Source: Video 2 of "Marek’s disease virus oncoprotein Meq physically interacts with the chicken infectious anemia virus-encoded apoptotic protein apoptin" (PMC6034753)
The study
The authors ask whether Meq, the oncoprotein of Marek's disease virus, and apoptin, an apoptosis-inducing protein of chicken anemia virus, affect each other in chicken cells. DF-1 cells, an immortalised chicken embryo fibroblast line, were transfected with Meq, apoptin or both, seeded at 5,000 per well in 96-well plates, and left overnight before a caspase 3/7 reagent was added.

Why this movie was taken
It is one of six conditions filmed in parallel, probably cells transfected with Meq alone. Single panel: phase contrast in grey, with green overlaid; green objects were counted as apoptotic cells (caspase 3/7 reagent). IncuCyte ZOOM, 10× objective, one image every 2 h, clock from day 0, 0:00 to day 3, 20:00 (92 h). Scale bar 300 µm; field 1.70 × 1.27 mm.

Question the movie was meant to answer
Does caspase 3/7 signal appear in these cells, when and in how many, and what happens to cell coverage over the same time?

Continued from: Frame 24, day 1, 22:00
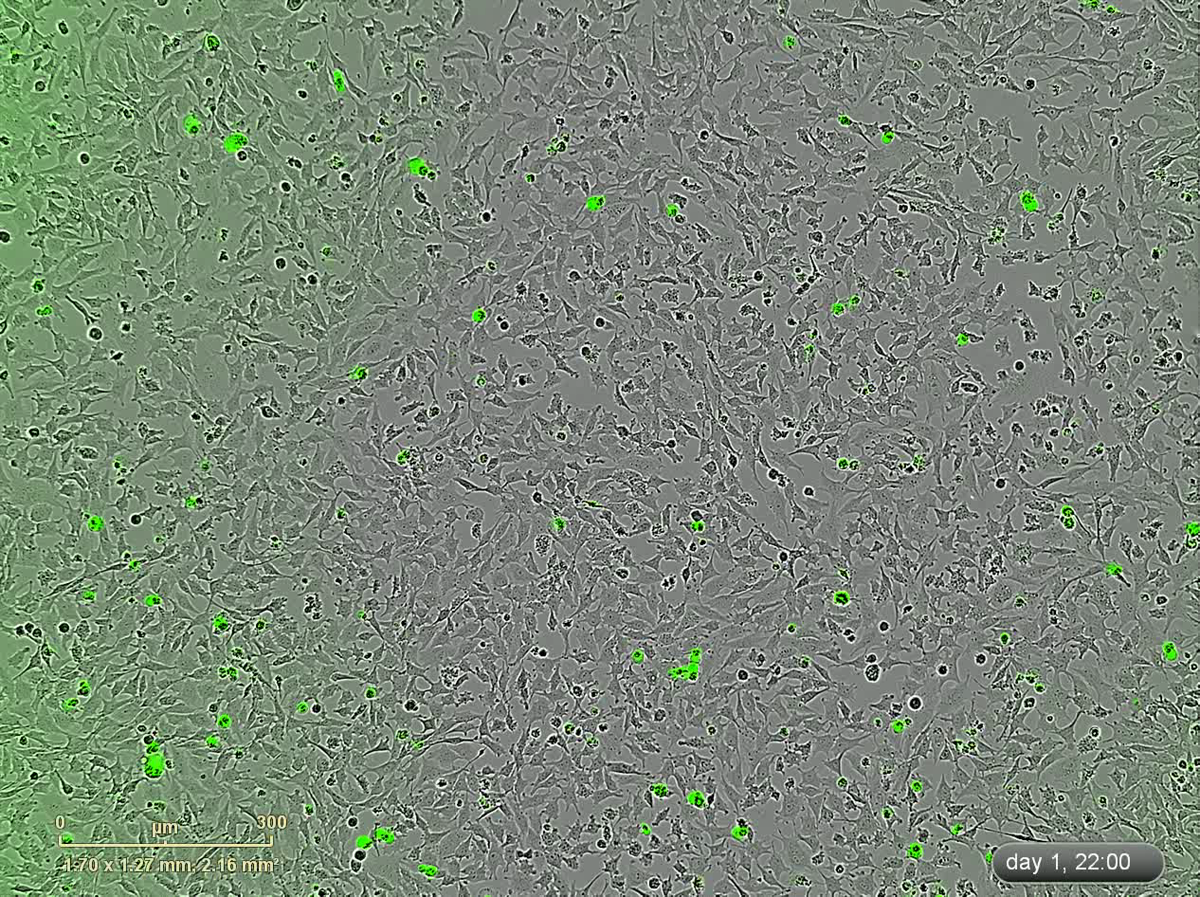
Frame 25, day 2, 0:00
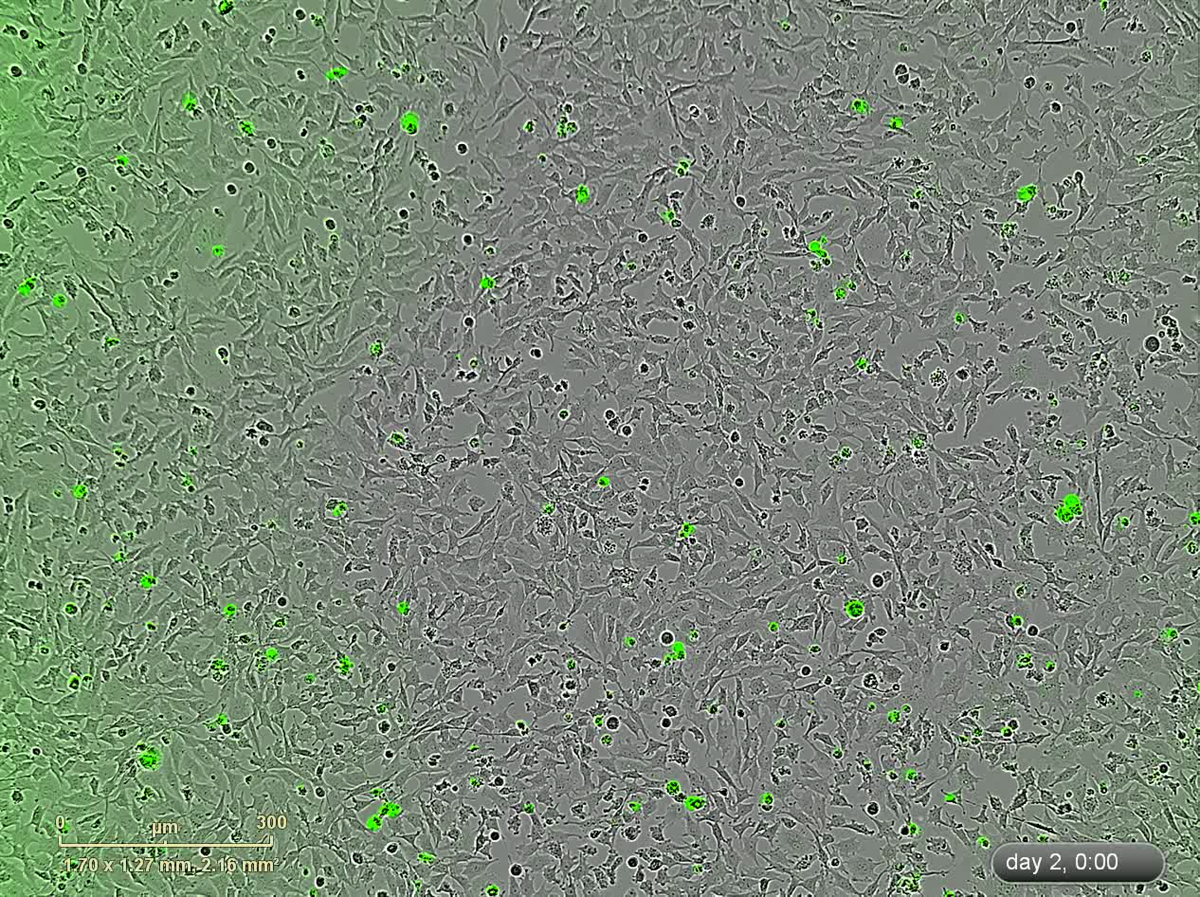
The caspase-positive population rises while the living fibroblasts reorganise around it. About 85 bodies are now clearly positive, against about 65 two hours earlier. Roughly four fifths of the earlier ones remain close to their old places, so the gain comes from new signals joining persistent ones. Individual bodies go in opposite directions. A strong positive in the upper left is probably the one now smaller, dimmer and knobbly, as expected when an apoptotic cell breaks up and loses dye-bound DNA. Near the left margin two weaker positives seem to have become brighter and rounder. On the right, a pair of positive bodies has become a larger bright cluster; neighbours may have activated caspases, or loose apoptotic bodies may have drifted together.

In the left and central sheet, many fibroblasts look flatter and longer, and some gaps are narrower, probably through spreading and crawling. Bare plastic remains on the right, and no retraction spreads outward from the dying cells, so deaths still look local and independent.

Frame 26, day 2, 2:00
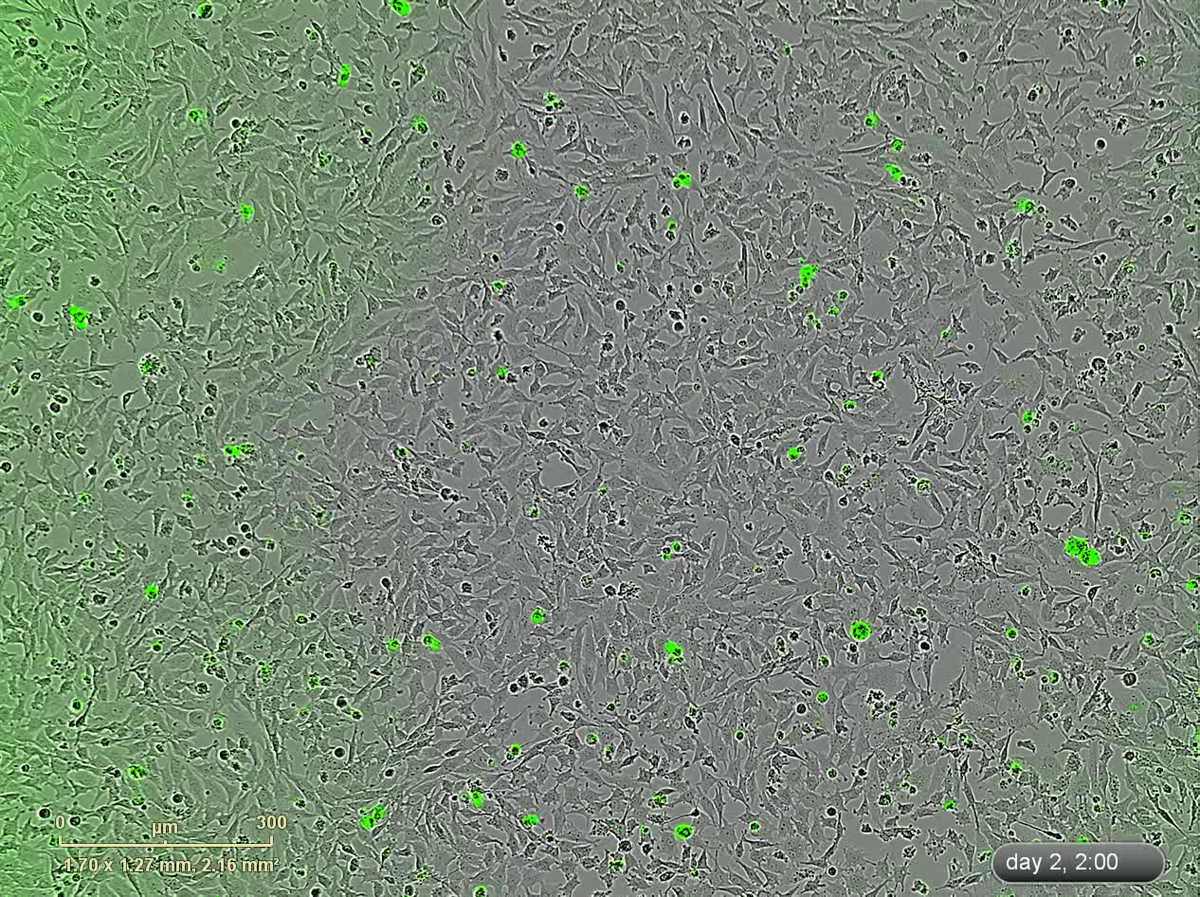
Fibroblasts on the right are now moving into bare plastic, while some dying cells show how loosely they are held. The broad gap there has broken into smaller ones as spindles and polygons spread into it, probably by actin-driven protrusion; division may contribute but cannot be followed.

The bright caspase 3/7-positive cluster on the right, now two mottled lobes, lies roughly 50 µm from its former place relative to the surrounding sheet, whereas a long spindle beside it has hardly moved. Apoptotic cells lose adhesions, so flow or crawling neighbours could carry them. That keeps drift open, beside new caspase activation in neighbours, as the reason the pair became a cluster. About two thirds of the positives still have a predecessor close by, so a move this large is the exception.

About 70 bodies are clearly positive, somewhat fewer than 2 h ago. Strong bodies near the upper left and upper right have probably dimmed and broken up, while the round one below the cluster stays bright, so turnover remains uneven.

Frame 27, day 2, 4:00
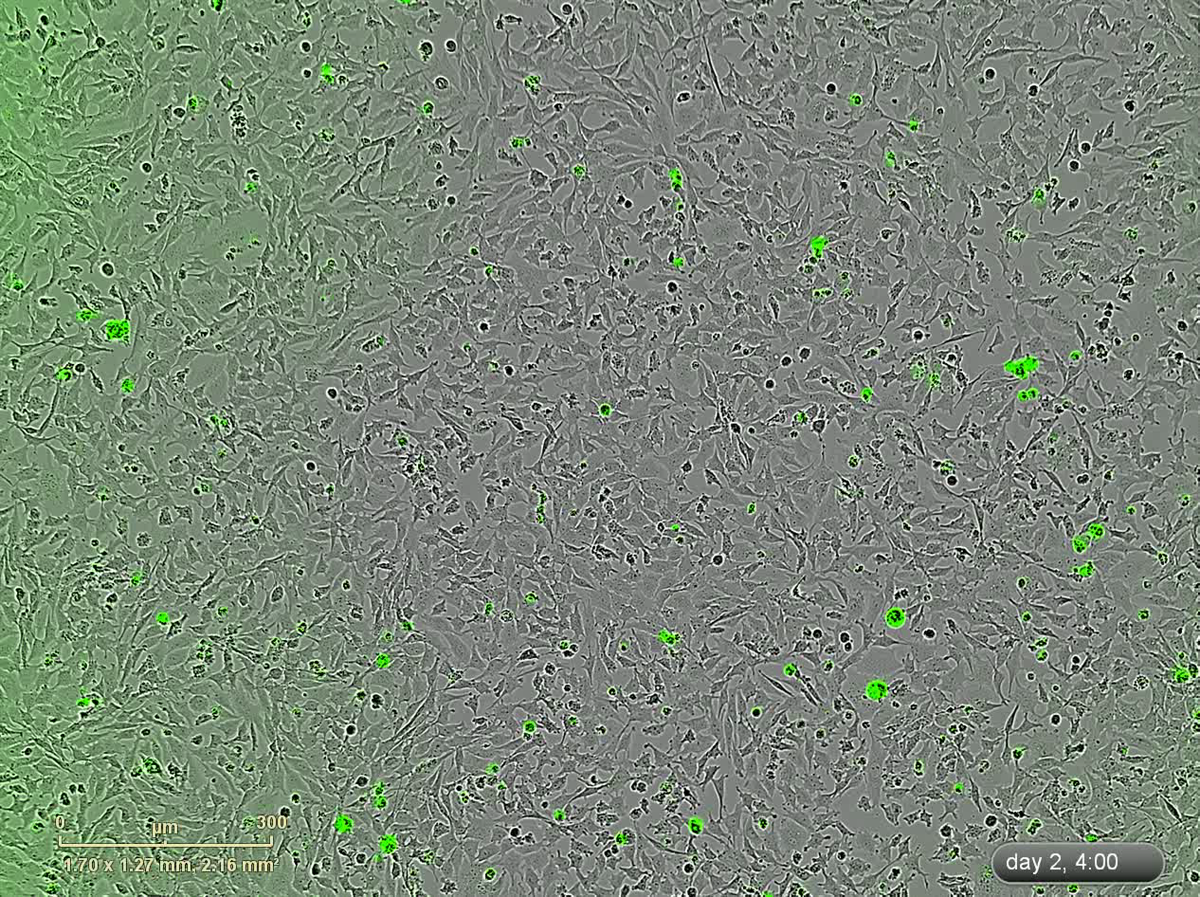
Most dying cells hold their place and signal over these 2 h while a minority move, fade or newly light up, and the living fibroblasts keep crawling among them. About 75 bodies are caspase 3/7-positive, and roughly three quarters of the earlier ones can be matched within 30 µm. Where the bright two-lobed cluster lay on the right, three smaller, separated bodies now sit; it has probably broken up, as expected when apoptotic cells bleb and lose adhesion. A new bright, irregular cluster lies about 250 µm away along the sheet. Since most bodies move only 10-20 µm, cells that have newly activated caspases explain it better than long-distance carriage of the old cluster, though one interval cannot decide.

The large round positive below is probably the same body, still bright and mottled but shifted about 50 µm. Other bodies move different distances in different directions, which fits loose corpses being nudged or carried. A second large round positive has appeared beside it.

The fibroblasts have changed outlines and partners, including the long spindle I used as a landmark. Coverage edges up slightly, and no neighbours retract around the dead.

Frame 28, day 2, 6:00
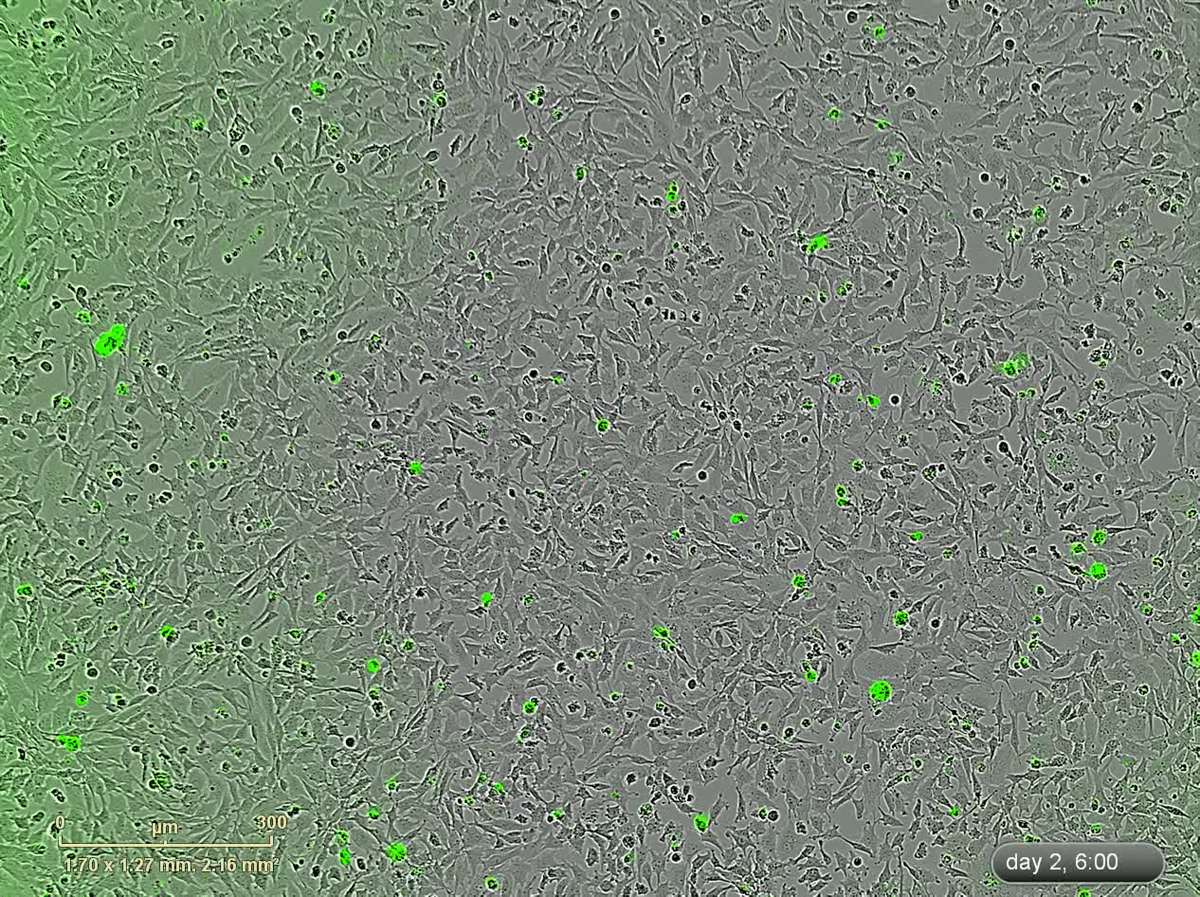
Several caspase 3/7-positive bodies stay put long enough to show different stages of dying. About 80 bodies are positive, and roughly three quarters of the earlier ones can be matched within 30 µm.

The bright cluster on the right has faded into dimmer, knobbly bodies in almost the same place, consistent with breakup and dye leaking through failing membranes. Of the two large round positives, the lower keeps its signal, while the other is probably now a smaller, lumpy body. At the left, a mottled cluster has become larger and more strongly positive. In the left-central sheet, strong signal now marks a clump of dark, knobbly cells that was only faint before, again suggesting that shape change can precede detectable caspase signal.

The living fibroblasts keep changing outlines and partners. Gaps persist on the right but are small, with only about 2% of the field left bare, so the sheet is near its fullest and further cell gain has little plastic to cover.

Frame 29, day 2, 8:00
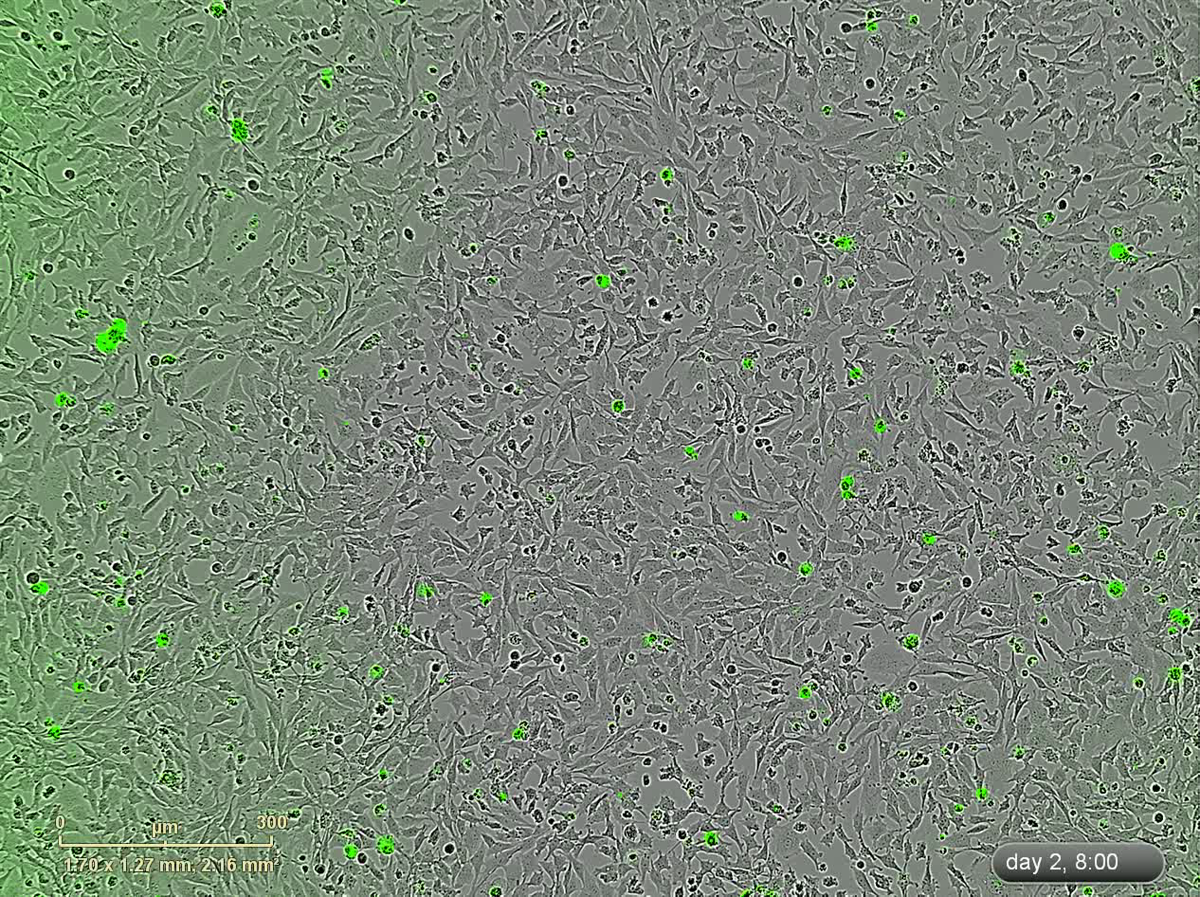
Dying cells keep moving through late apoptosis while others become newly positive, so the balance holds at roughly 75 caspase 3/7-positive bodies. The large round positive that kept its signal last time is now probably a smaller, dimmer, knobbly body close by, as expected if it fragments and loses dye-bound DNA. It lies beside a very broad, flat cell that has stayed in place, so fading, not only drift, probably explains the change. A close pair farther up the sheet stays strongly positive, and the bright cluster at the left margin persists, so the pace of dying still differs between cells.

Strong signal appears where none lay before, on a lobed cluster at the upper left and a compact body at the upper right. Local caspase activation is likely, though carried-in corpses cannot be excluded.

Spindles and polygons again change shape and partners. Only small gaps remain, about 2% of the field, and coverage shows no clear gain. New cells may be offsetting deaths, packing more tightly, or growth may have slowed; this view cannot separate these.

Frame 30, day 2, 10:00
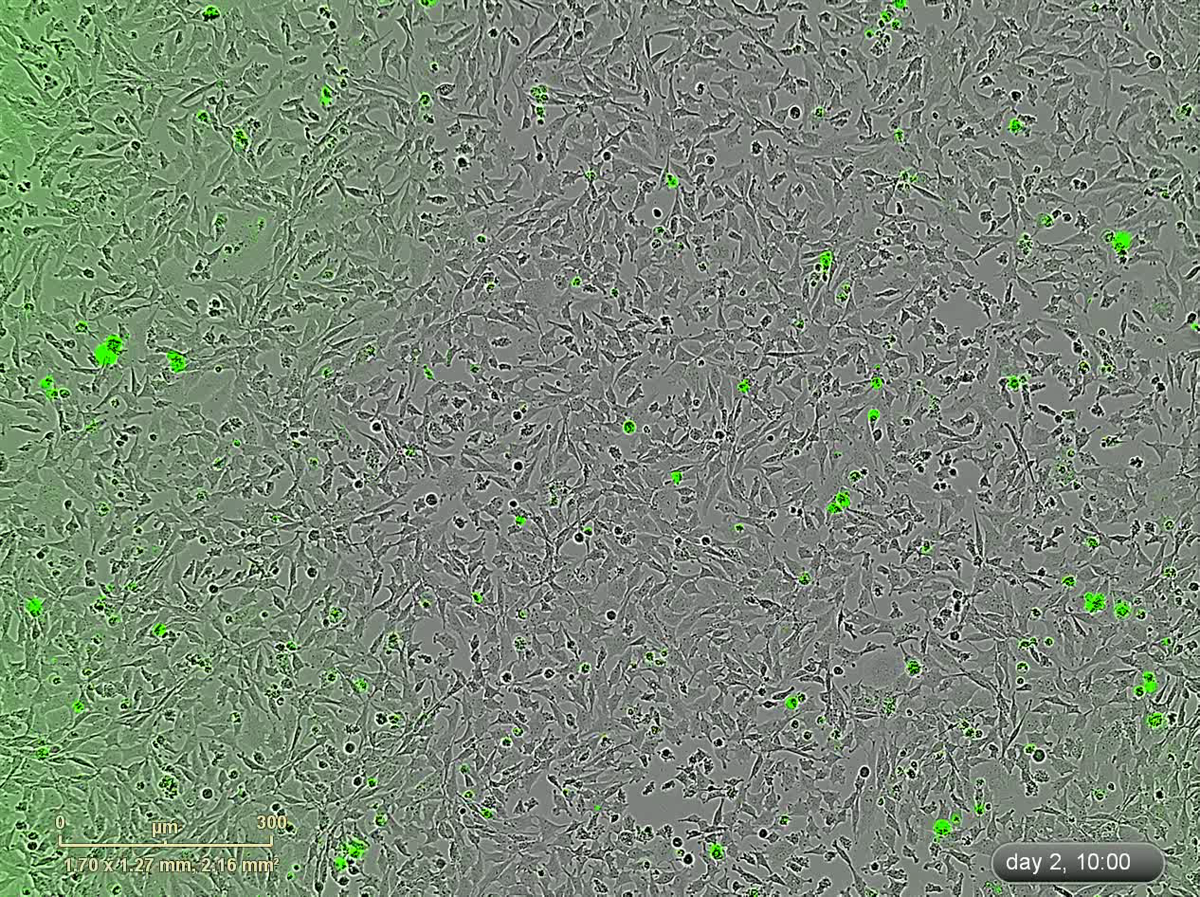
The balance between new and fading caspase signal holds at roughly 70 positive bodies. The lobed cluster at the upper left that turned strongly positive last time is now probably a dim, knobbly body in almost the same place, so its bright phase may have lasted only a few hours. To the right of the persistent left-margin cluster, strong signal now marks a clump where dark, round bodies with only weak signal lay before, consistent with rounding ahead of strong caspase activity.

Dying bodies mostly hold their ground: about three quarters can be refound within 30 µm, and the close pair and the body beside the broad flat cell moved only about 10-20 µm relative to the sheet. That needs no fluid flow; crawling neighbours could nudge weakly attached bodies this far. A new bright, lobed cluster beside a round positive on the right is therefore more likely local activation than a body carried from far away.

Living fibroblasts again change shape and partners; some gaps close as others open, with no net gain in coverage.

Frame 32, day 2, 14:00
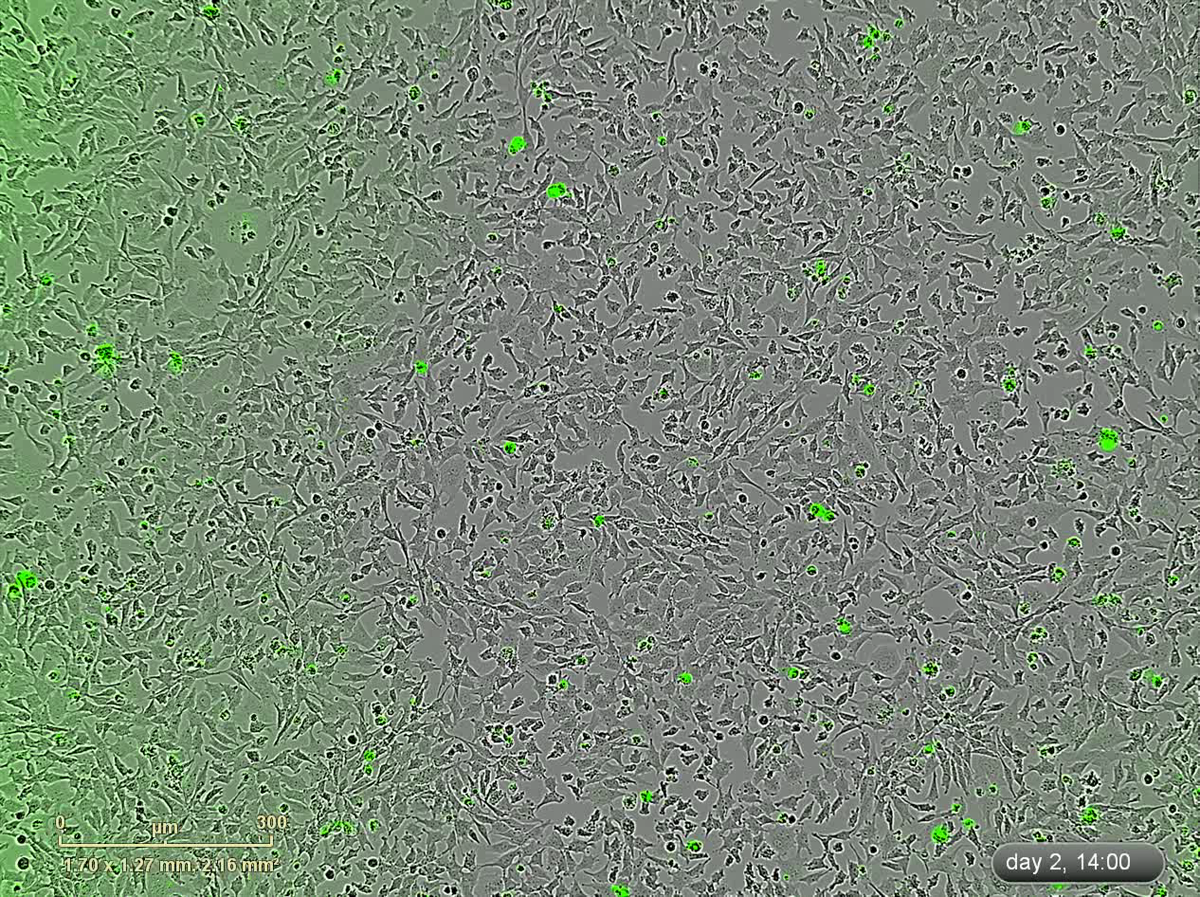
The living fibroblasts have probably begun to lose coverage, while about 80 bodies are caspase 3/7-positive, most of them the same bodies as 2 h before. Many spindles and polygons look shorter, and gaps have widened, especially in the upper and central sheet and mainly in the last 2 h. The retraction is not centred on positive cells, so shared stress such as nutrient depletion or a brief disturbance is more likely than neighbours reacting to death. Day 0's retraction reversed, so this one may too.

The bright lobed cluster on the right and the round body beside it have faded almost in place into a dim, knobbly row, favouring fragmentation and dye loss over drift. The long-lasting left-margin cluster becomes smaller and more mottled but stays strongly positive, and the close pair stays bright. Farther up the right side, a large body turned strongly positive within 2 h and held its place and signal for the next 2 h. Two new bright bodies in the upper centre could be local activation or carried-in corpses.

